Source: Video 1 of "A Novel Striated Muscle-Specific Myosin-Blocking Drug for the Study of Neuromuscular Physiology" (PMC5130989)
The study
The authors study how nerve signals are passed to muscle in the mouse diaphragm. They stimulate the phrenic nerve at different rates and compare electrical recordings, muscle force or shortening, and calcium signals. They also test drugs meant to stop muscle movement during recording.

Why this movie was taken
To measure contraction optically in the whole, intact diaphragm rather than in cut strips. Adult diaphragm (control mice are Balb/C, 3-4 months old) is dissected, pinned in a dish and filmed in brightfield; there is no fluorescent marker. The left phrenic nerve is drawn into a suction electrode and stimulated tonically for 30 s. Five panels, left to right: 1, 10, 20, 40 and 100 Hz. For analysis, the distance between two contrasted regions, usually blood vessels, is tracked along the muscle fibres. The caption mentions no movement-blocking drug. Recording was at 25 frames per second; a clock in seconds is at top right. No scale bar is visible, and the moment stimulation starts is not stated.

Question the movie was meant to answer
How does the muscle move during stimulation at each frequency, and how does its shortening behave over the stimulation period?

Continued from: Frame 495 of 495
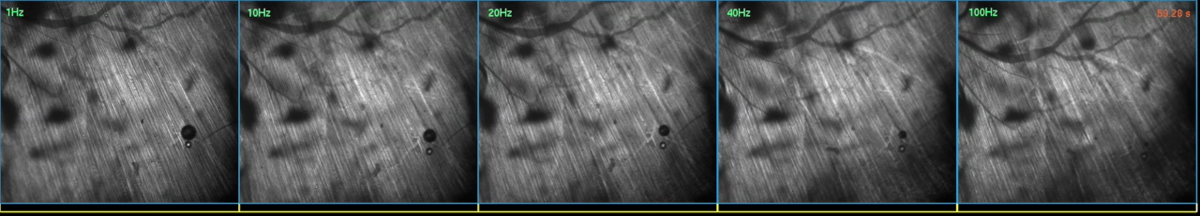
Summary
Each phrenic nerve impulse releases acetylcholine onto diaphragm fibres, their action potentials trigger calcium release, and myosin pulls on actin until calcium is pumped back. The fibres rested in all five trials until about 15.1 s. By 15.24 s the 1 and 40 Hz fibres had shortened by about 5%, and the others followed by 15.36 s. At 1 Hz, 33 twitches came about 0.92 s apart on the clock, caught at up to 7% shortening, each returning near rest. At 10 Hz the fibres first swung between about 4 and 9%; the peaks held while the troughs rose to nearly 8%, so relaxation between impulses became less complete. At 20, 40 and 100 Hz they stayed shortened, as overlapping calcium release would allow. Shortening peaked near 25% at 36 s (20 Hz), 32% at 24–29 s (40 Hz) and 23% at 17–23 s (100 Hz), then faded to about 23, 25 and 13%. Drive ended near 45 s and all trials relaxed, with a slow tail and 6–7% residual shortening after the three highest rates. A brief disturbance at 40 Hz near 56.7 s was probably passive.

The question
The movie largely answers it. It shows separate twitches at 1 Hz (frames 128-375), unfused cycling at 10 Hz (129-373) and sustained shortening at 20–100 Hz (129-375). Shortening rose fast, then gained slowly at 20–40 Hz (131-241). The ability to hold it fell with rate: at the end of the train about 92% of peak remained at 20 Hz, 77% at 40 Hz and 56% at 100 Hz, so fade was earliest and deepest at 100 Hz. Relaxation followed (374-442). The movie steps in 0.12 s intervals, too coarse for twitch shape or for proving full fusion at 20 Hz. The percentages come from one speck and the main vessel per trial, so they are good to about 1%; a bubble farther along gave the same time courses. Blurred dark patches that stay put while the fibres slide are not useful landmarks. Movement cannot locate the cause of the fade.

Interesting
Fade grew with stimulation rate while 1 Hz twitches persisted, as expected if transmission or excitation fails at high rates. In the study's separate calcium movie, the drop in fluorescence at stimulus end, compared with the rise at onset, was about 94% at 10 Hz, 84% at 20 Hz, 56% at 40 Hz and 21% at 100 Hz. Loss of fibre activation is therefore likelier than cross-bridge fatigue alone. Other wild-type mouse diaphragms showed no decline within short trains when stimulated directly [PMC4516896]. Confidence is moderate; endplate recordings and direct muscle stimulation in this preparation would test it.

Slow extra shortening at 20 and 40 Hz could reflect myosin light-chain phosphorylation, the main mechanism of potentiation in fast mouse muscle [PMC9718938], slower calcium clearance or tissue creep. The gain is clear, the cause is not. Force and calcium recordings with muscles lacking myosin light-chain kinase would separate these.

Relaxation slowed with activity: the 10 Hz troughs rose, and final re-lengthening took about 0.3 s to halve at 20–100 Hz, longer than a twitch. Parvalbumin saturation slows relaxation after long tetani in mouse fast muscle [PMC9138604], and slower pumps or cross-bridges could add to it. A trend among 20, 40 and 100 Hz is not resolved, since stops are unmarked. Marked stops and fast calcium imaging would test it.

